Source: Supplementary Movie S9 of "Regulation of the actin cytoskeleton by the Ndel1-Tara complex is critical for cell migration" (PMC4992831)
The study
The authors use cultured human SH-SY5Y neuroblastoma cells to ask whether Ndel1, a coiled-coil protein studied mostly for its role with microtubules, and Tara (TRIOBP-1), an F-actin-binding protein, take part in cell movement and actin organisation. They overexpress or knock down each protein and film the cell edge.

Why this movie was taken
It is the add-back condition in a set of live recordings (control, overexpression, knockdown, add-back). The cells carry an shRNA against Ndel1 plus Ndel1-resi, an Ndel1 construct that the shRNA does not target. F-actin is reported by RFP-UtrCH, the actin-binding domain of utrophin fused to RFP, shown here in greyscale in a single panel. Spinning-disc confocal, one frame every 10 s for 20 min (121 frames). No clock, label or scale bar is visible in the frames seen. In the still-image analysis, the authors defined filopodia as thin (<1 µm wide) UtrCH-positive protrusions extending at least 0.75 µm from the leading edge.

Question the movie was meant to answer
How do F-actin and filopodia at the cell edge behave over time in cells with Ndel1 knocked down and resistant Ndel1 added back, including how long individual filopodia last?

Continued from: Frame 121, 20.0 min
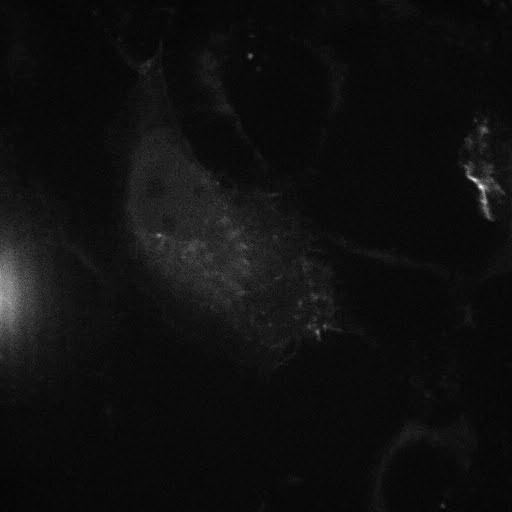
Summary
This SH-SY5Y cell continually rebuilds its cortical F-actin while keeping one preferred protrusive side. Filopodia persist while tip assembly and bundling outpace disassembly and retrograde flow. The denser actin beside them behaves like ruffles, probably Arp2/3-built. At 0 min, dense clusters line the concave flank. By 6.3 min a broad shoulder and an opposing lobe both bristle with filopodia. Both zones then lose dense actin, relative to the cell body, by 8.2 min, and parallel filopodia lengthen on the lobe from 9.2 to 10.8 min. By 10.8 min the concave flank carries a scalloped ruffling lobe, and a smooth arc lies below the shoulder. Curved F-actin lines appear by 13.5 min and disperse by 14.3 min, while the apex retracts and the cell shortens. A branched shoulder fold forms by 17.2 min, breaks up by 19.0 min, and a process regrows at the shoulder's lower tip. From about 5 min the opposite flank gradually loses its sharp rim, and later the nucleus becomes discernible, so a rising focal plane probably accounts for part of the apparent loss of edge actin. Each frame is displayed relative to its own brightest point (single specks at 9.7 and 17.8 min), so general dimming or brightening reports neither F-actin change nor bleaching.

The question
The movie answers this partly. With Ndel1 added back, the cell makes many filopodia and its edge actin stays dynamic, most clearly from 0 to about 11 min (6.3 and 10.8 min are good examples). Lifetimes vary. Some spikes last under a minute, the parallel filopodia about 1.6 min (9.2-10.8 min), a shoulder spike at least 2.5 min (2.7-5.3 min, possibly four minutes) and the long, curved filopodium about three minutes (to 12.7 min). The longest keep their site from frame to frame, so shaft exchange is unlikely but not excluded. Late lifetimes on the opposite flank are unreliable because that edge leaves focus (17.5, 20.0 min). In the companion movies, a rough count over the first 10 min gives about 1.2 spikes per 100 pixels of edge in this cell and in the control, against 0.6 in the Ndel1-knockdown cell. That is the direction rescue would predict, but with one cell each, and focus that also drifts in the control and differs in the knockdown, it cannot show rescue. Tara is not visible here.

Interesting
1. Some filopodia outlast the dense actin at their roots, as on the opposite lobe between 4.7 and 8.2 min. Bundled shafts may turn over more slowly than the branched network; with purified proteins, fascin bundling slows disassembly by cofilin [PMC10949937]. I am moderately sure. Fascin and Arp2/3 markers, photobleaching of shafts and roots, or brief Arp2/3 inhibition (CK-666) would test this.

2. F-actin rings and loops open and close without visible uptake, at the shoulder (9.0-9.2 min), at mid-flank (about 9.5-10.7 and 14.7-15.2 min) and in the neighbour (17.5-18.0 min). They could be ruffles or abortive macropinocytic cups; elsewhere, several ruffle shapes can yield macropinosomes [PMC8355319]. I am confident of the shape changes but unsure of their identity. Fluid-phase dextran with fast z-stacks would separate these.

3. A granular, probe-rich zone is visible beside the nucleus from about 8 min, with a bright focus from 19.3 min. It could be endosomal or Golgi-associated actin, which would be notable because Ndel1 also works with dynein. My confidence is low, since the focal plane moved through the cell. Rab and Golgi markers in z-stacks, compared with the knockdown, would test it.

